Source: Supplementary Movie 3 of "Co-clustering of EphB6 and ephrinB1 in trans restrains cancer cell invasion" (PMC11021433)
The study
The authors co-culture two sublines of the human breast cancer line MDA-MB-231, one expressing a fluorescently tagged Eph receptor and the other its membrane-bound ligand ephrinB1, and film live cells to study how receptor and ligand behave where neighbouring cells meet. They compare the pseudokinase EphB6 with the catalytically active receptor EphB1.

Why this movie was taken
It shows the kinase-inactive EphB1 mutant D744N, used to test whether kinase activity matters for the fate of receptor and ligand. Cyan is D744N-EphB1-mNeonGreen in the receptor cells; magenta is ephrinB1-Halo labelled with JFX650 dye in the ligand cells; overlap of the two looks white. Expression is induced with doxycycline. Lattice light-sheet microscopy, shown as maximum-intensity projections. A title card comes first, then a single image panel with text beside it. The printed clock reaches 00:29:55 (about 30 min of imaging). A scale bar is drawn but its length is not printed; the matching figure uses 10 µm.

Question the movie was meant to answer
What happens over time to the receptor and ligand signals where the two cell types meet, and where do they go?

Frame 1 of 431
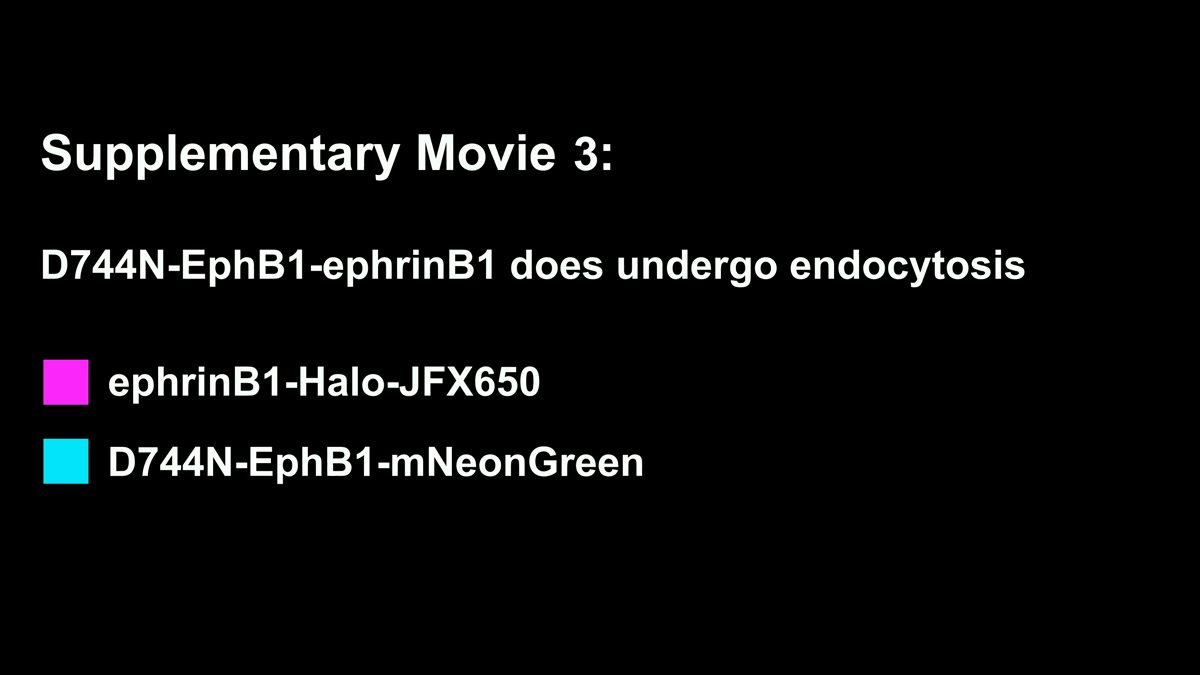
In this system, two breast cancer sublines meet and bind each other through proteins that both stay anchored in membranes. Receptor cells carry D744N-EphB1-mNeonGreen and ligand cells carry ephrinB1-Halo, so the two proteins can pair only where the cells touch. In other work, such pairing gathers Eph and ephrin into clusters. The receptor's kinase then signals into its own cell while ephrinB signals back into the other, often driving the cells to repel. Because binding is tight, separation requires breaking the bridge, either by protease cleavage or by trans-endocytosis, in which one cell swallows the complex along with a piece of its neighbour's membrane.

The D744N mutation removes catalytic activity, so the experiment asks whether clustering and uptake need EphB1's own phosphorylation or whether binding and scaffolding suffice. Complexes held at the junction would keep both labels there; uptake would produce double-labelled puncta moving into a cell, and the identity of that cell would show the direction of transfer.

No cells are visible yet, so their state cannot be judged. The title card states that the mutant complex "does undergo endocytosis"; that is the authors' conclusion, which the coming frames must support.

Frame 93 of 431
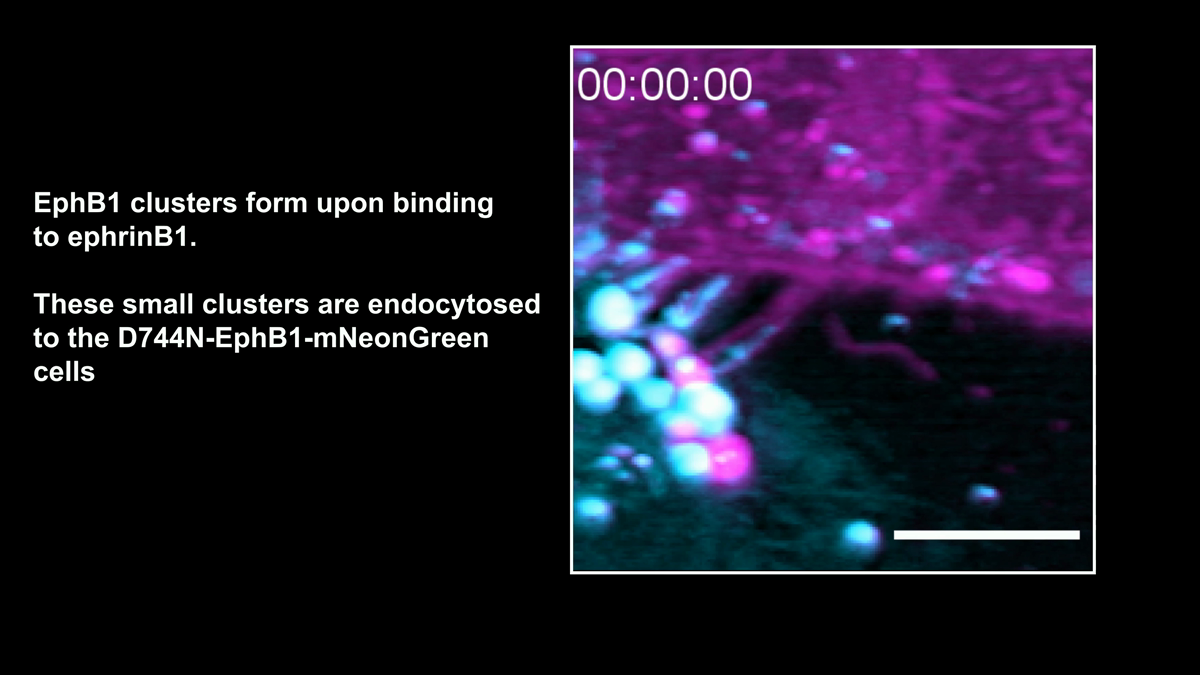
At the first time point the receptor and ligand cells are already joined, and much of the D744N-EphB1 is already clustered, so binding began before filming. The ligand cell spreads ephrinB1 across a broad, ruffled surface and extends thin processes over the gap. Short fibres bridging to the receptor cell carry both labels, as expected where receptor and ligand pair along filopodia or retraction fibres.

The receptor cell has only a faint diffuse receptor signal, but near the contact it holds a crowd of round, bright bodies, about 2–3 µm wide if the bar is 10 µm. Many contain both proteins, suggesting that complexes were taken up earlier and collected in large endosomes. At least two are dominated by ephrinB1 but still carry more receptor signal than the diffuse background, perhaps because acid has dimmed their mNeonGreen. Projection cannot yet prove these bodies are internal.

Receptor-bearing puncta over the ligand cell could be surface clusters or uptake in the opposite direction. The caption's claim of transfer into receptor cells still needs tracked movement.

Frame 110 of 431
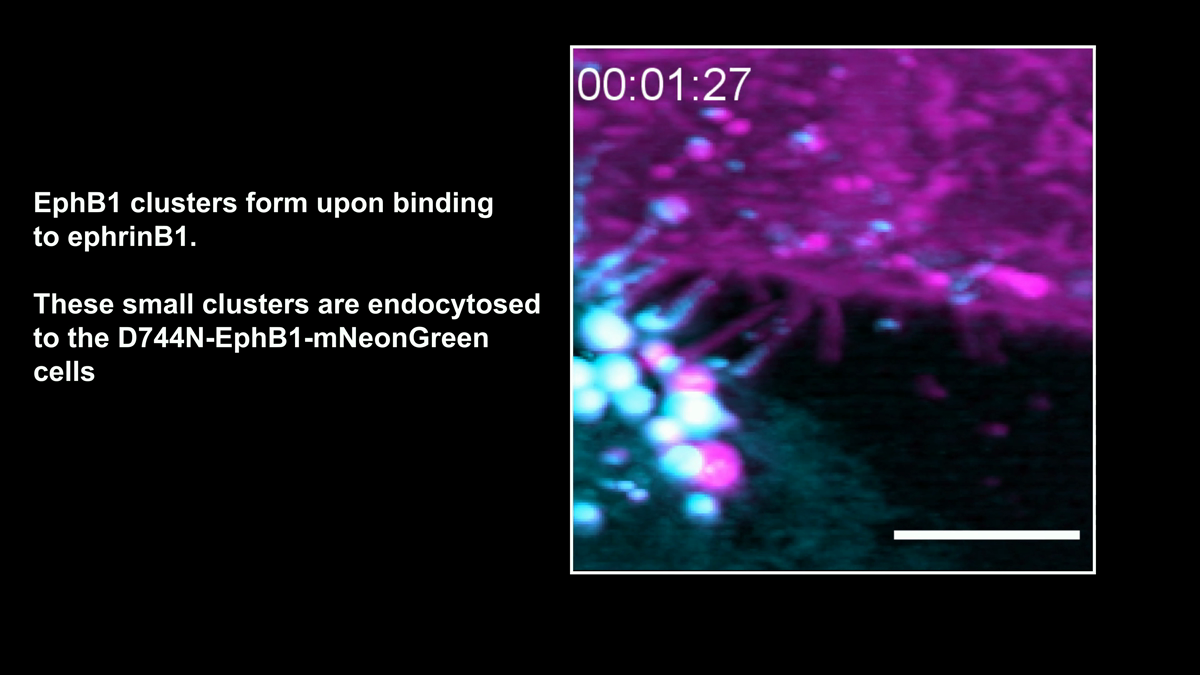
The receptor cell is moving cargo inward: a bright punctum, mainly D744N-EphB1 with some ephrinB1 signal, first wavers near the cell margin, then runs to the cluster of large bodies and stops beside the outermost ephrinB1-rich one. Its fastest step covers about 5.5 µm in 8 s (if the bar is 10 µm), or 0.7 µm/s, far more directed than drift. In other cells such runs fit endosomes hauled along microtubules, probably here by dynein. This strengthens the earlier reading that these bodies are internal, but the punctum came from away from the contact, so its uptake was not filmed; nor has it visibly fused.

At the contact, receptor-bearing clusters shift along the bridging fibres, and one fibre's near end loosens from its earlier arc into a hooked, then straighter strand, suggesting a changed attachment. By 01:27 a small receptor cluster has parted from that strand and lies about 1 µm closer to the large bodies, a first candidate for receptor leaving a fibre. The ligand cell's free process shortens and swings back, like a probing filopodium.

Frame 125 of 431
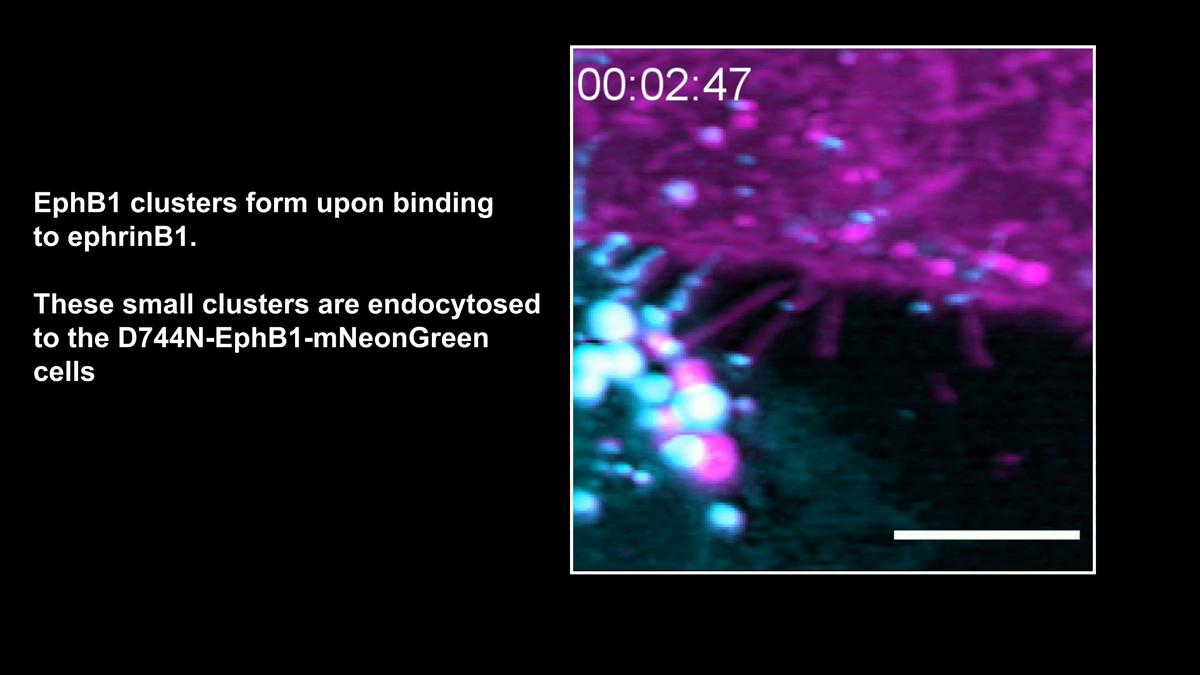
The receptor cell appears to take a small D744N-EphB1 cluster from a bridging fibre to its store. The cluster that had parted from the fibre end moves on to the rim of an ephrinB1-rich body, flattens into a cap there at 01:44, and is no longer separate by 01:52, after about 2.4 µm in 32 s (if the bar is 10 µm). Uptake and fusion would explain this, but so would slipping behind the body, and the pinch-off itself is not resolved.

The receptor that stayed on that fibre shortens over about a minute from a streak to one compact punctum at the tip, beside the receptor cell's margin. Receptor bound to ephrinB1 is probably sliding together into a denser cluster, which would not need the missing kinase activity, though retraction of a thin receptor-cell process could look the same.

The inward-moving cargo's stop was only temporary: it touches the large bodies, then jumps about 3 µm away and stays separate, so they did not lastingly fuse. A smaller double-labelled punctum shuttles out from another body and back, as endosomes do when opposing motors compete. The large bodies themselves persist, consistent with a long-lived store.

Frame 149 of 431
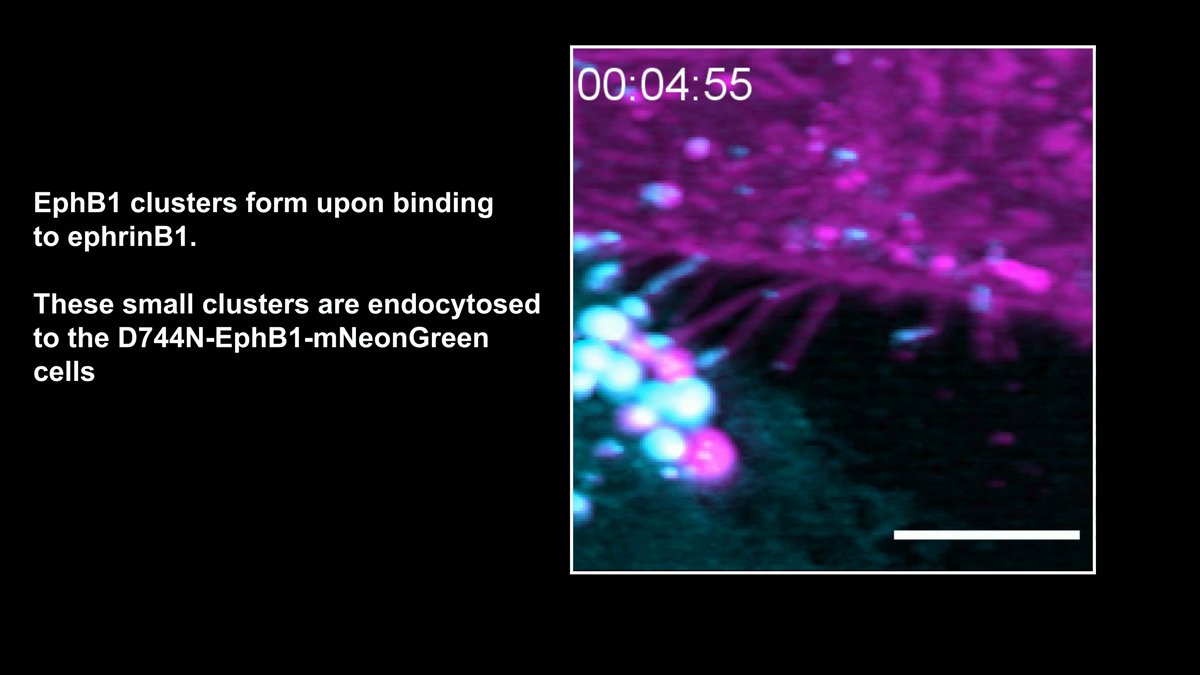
The receptor cell moves its stored complexes both ways, so the large bodies are not a one-way sink. The bright cargo that had left them steps outward at 03:35 and 03:43, then makes a run of about 4 µm in 8 s to the edge of the field (if the bar is 10 µm) and leaves it soon after. It can be followed at each step, so this is one endosome on an outward, perhaps kinesin-driven run. The shuttling double-labelled punctum instead returns to the largest body, shows briefly as a pointed bump, and is no longer separate by 04:15. Fusion would explain this, but so would passing above or below it in the projection.

At the contact, the cluster at the fibre tip comes up beside an ephrinB1-rich body, but stretches back into a streak by 04:31. Its earlier compaction was therefore reversible, not a committed step towards uptake. Other fibres keep their D744N-EphB1 streaks as their shafts shift, so pairing without kinase activity persists there, and this cluster's transfer from fibre to endosome remains unseen.

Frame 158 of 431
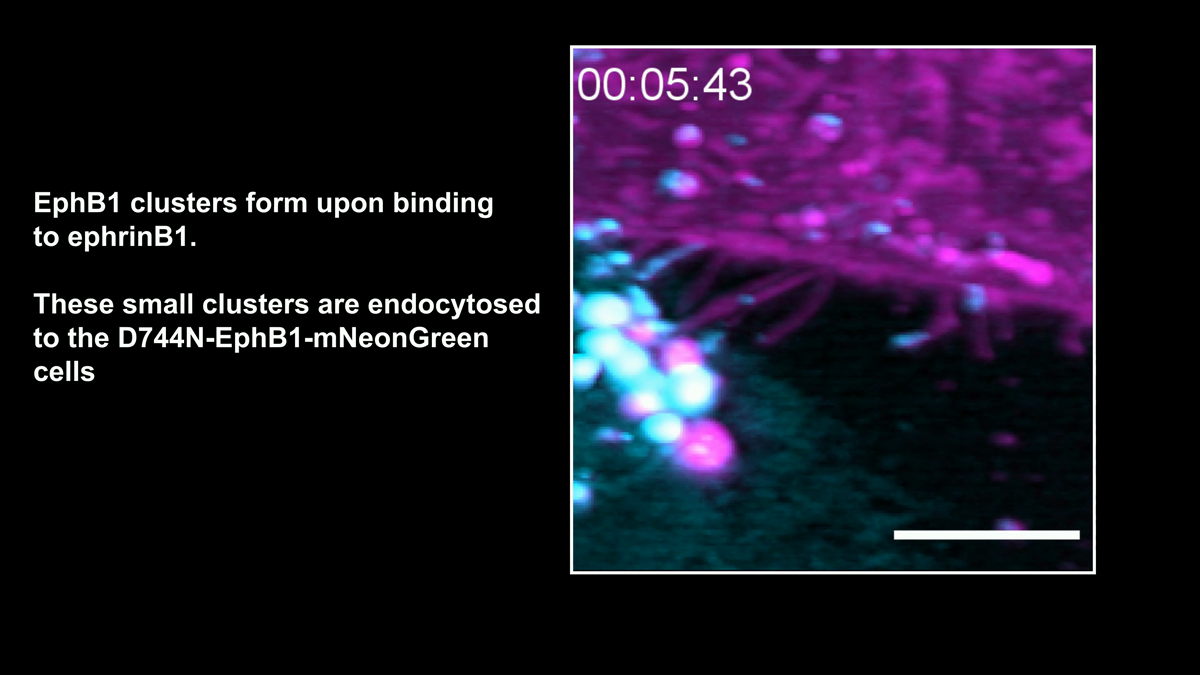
The kinase-dead receptor stays bound along the bridging fibres while the two cells pull and slacken them. The ligand cell's free process swings toward the receptor cell and bows, and its neighbours also curve, so tension or anchorage is probably changing. A small D744N-EphB1 punctum on a shaft shifts about 1.4 µm toward the receptor cell over 48 s (if the bar is 10 µm). That pace would suit actin-driven transport, but the shaft itself is moving and may simply carry it.

Beside the large bodies, the rounded fibre end stretches into a streak, again showing that compaction is reversible. The fibre-tip cluster near the ephrinB1-rich body shortens and dims, which could be the start of uptake, dispersal or a change in overlap; no vesicle is seen leaving it. The large endosome-like bodies persist.

Over the ligand cell, round puncta carrying both labels also move, one appearing about 2 µm from where a receptor streak vanished. Uptake into the ligand cell therefore remains possible, though these may be surface clusters.

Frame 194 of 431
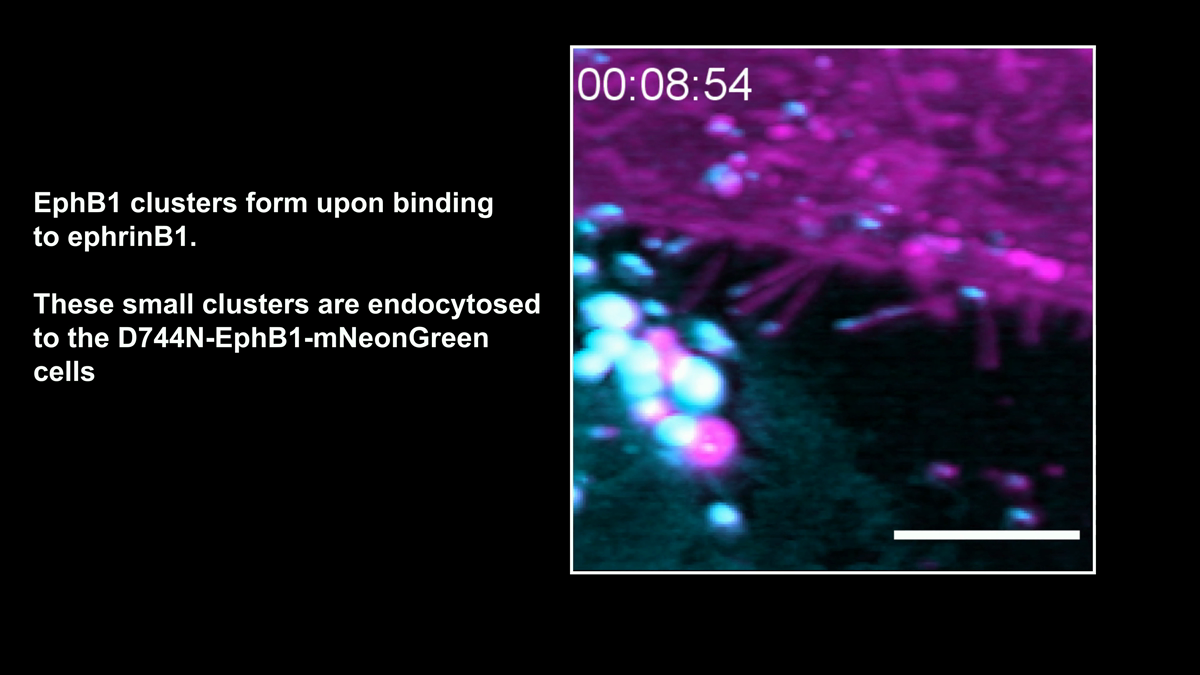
The receptor cell now handles a contact cluster as loose cargo. The D744N-EphB1 cluster beside the ephrinB1-rich body moves outward with no fibre attached, reaches about 1.5 µm from the ligand process's curved tip at 06:47 (if the bar is 10 µm), then returns about 2.7 µm in 16 s. By 07:10 it is no longer separate from a small receptor-rich body at the store's edge. Fusion would explain this, though overlap would too.

From 07:50 an elongated receptor-rich body collapses against the largest body and spreads over its neighbours. By 08:14 a chain of receptor-bright lobes reaches out from the store to a fibre tip, and by 08:22 it has drawn back into one compact body. This body therefore probably emerged from the store, touching the fibre only briefly.

The larger cargo is back by 05:59, moves about 4 µm inward in 32 s to just outside the outermost ephrinB1-rich body, then retreats as far by 07:10 and later returns partway. Repeated approach without fusion suggests that docking, not delivery, is limiting. At the contact, small receptor clusters sit at several fibre ends, needing no kinase activity.

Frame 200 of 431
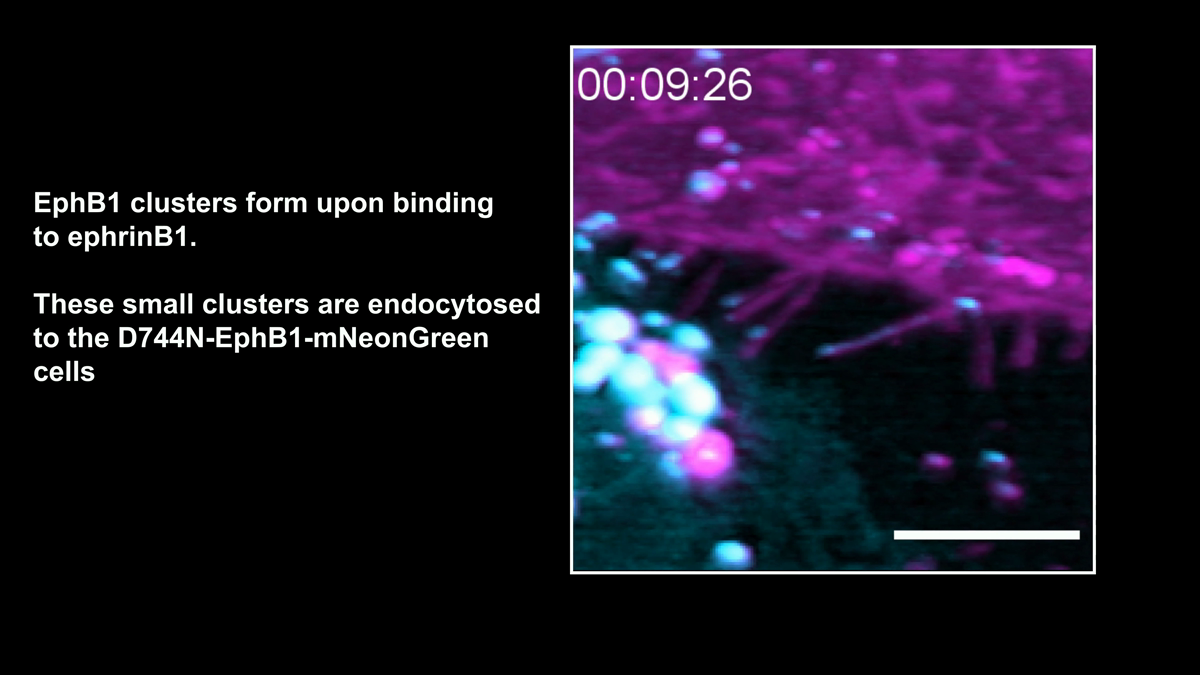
The receptor-rich body beside the large endosome-like bodies behaves like a soft membrane compartment. Within 8 s it stretches into a crescent curved around its largest neighbour, keeps that form until 09:18, then rounds up closer to the group by 09:26. Forces from motors or crowding between rigid neighbours could deform an endosome this way. It remains separate, so this is not fusion, and a surface cluster seen edge-on is not excluded.

The stored cargo moves in bursts: about 3 µm in 8 s, a 16 s pause, then a similar sideways jump. Such stop-and-go fits motors engaging and letting go.

At the contact, one ephrinB1 fibre now reaches about 1 µm past its D744N-EphB1 cluster, which had marked its tip. The ligand cell's process is probably lengthening while bound receptor stays put, though tilting could contribute. The longer fibre also advances slightly, keeping its receptor streak at its end. Tip enrichment is thus not fixed, and no fibre cluster visibly enters the receptor cell.

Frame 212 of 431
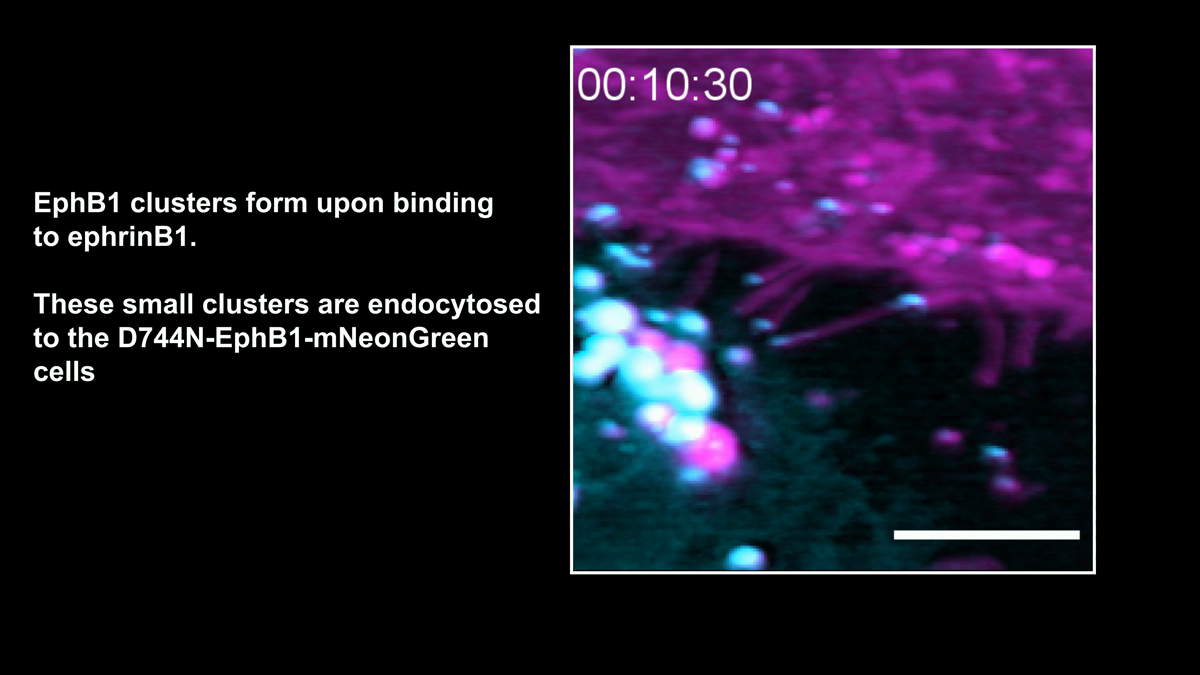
The two cells give another candidate for uptake, but an ambiguous one. A small punctum carrying both labels appears at 09:58 between the large endosome-like bodies and a nearby ephrinB1 fibre end, and by 10:30 it is round and separate from both. As it appears, that fibre's end draws back about 1 µm, cancelling its earlier reach past its D744N-EphB1 cluster, so the punctum could be a pinched-off tip. However, it first looks joined to the neighbouring receptor-rich body, so budding outward from an endosome is at least as likely, and no inward entry follows.

The ligand cell also moves its longest fibre: tip and base cluster both shift nearly 3 µm toward the receptor cell, so the process slides and straightens rather than grows, probably dragged by cortical actin. Its tip cluster persists. In contrast, another receptor cluster moves almost 2 µm back toward the ligand cell by 09:50, as retrograde actin flow could produce. Bound complexes therefore do not travel only toward the receptor cell.

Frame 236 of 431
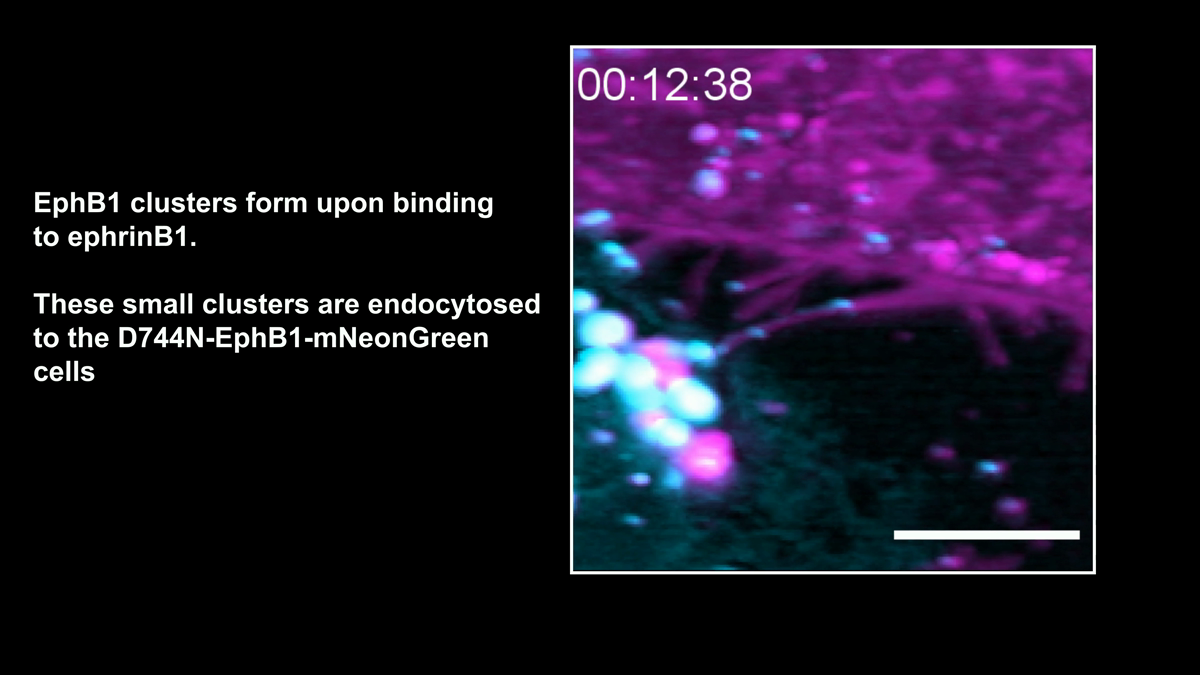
The receptor cell may be absorbing the small double-labelled punctum seen earlier, but into a neighbouring compartment rather than directly across the contact. By 10:54 the separate punctum is gone and the adjacent receptor-rich body is drawn out toward its former position. By 11:58 the body is round again. Fusion of two vesicles, or retraction of a bud, would explain this, though overlap in projection remains possible.

The ligand cell's longest fibre supplies another candidate contact. Its end advances about 2 µm within 24 s (if the bar is 10 µm), meets the stretched body by 11:10 and then stays close to it. The D744N-EphB1 cluster farther back moves steadily about 3.6 µm toward the receptor cell by 12:38. With the end nearly stalled, the fibre bows, suggesting it is pushed against an obstacle or has lost tension. The kinase-dead receptor stays on it throughout, and no pinching off is visible.

The mobile cargo leaves the field near 12:00, while the large bodies persist.

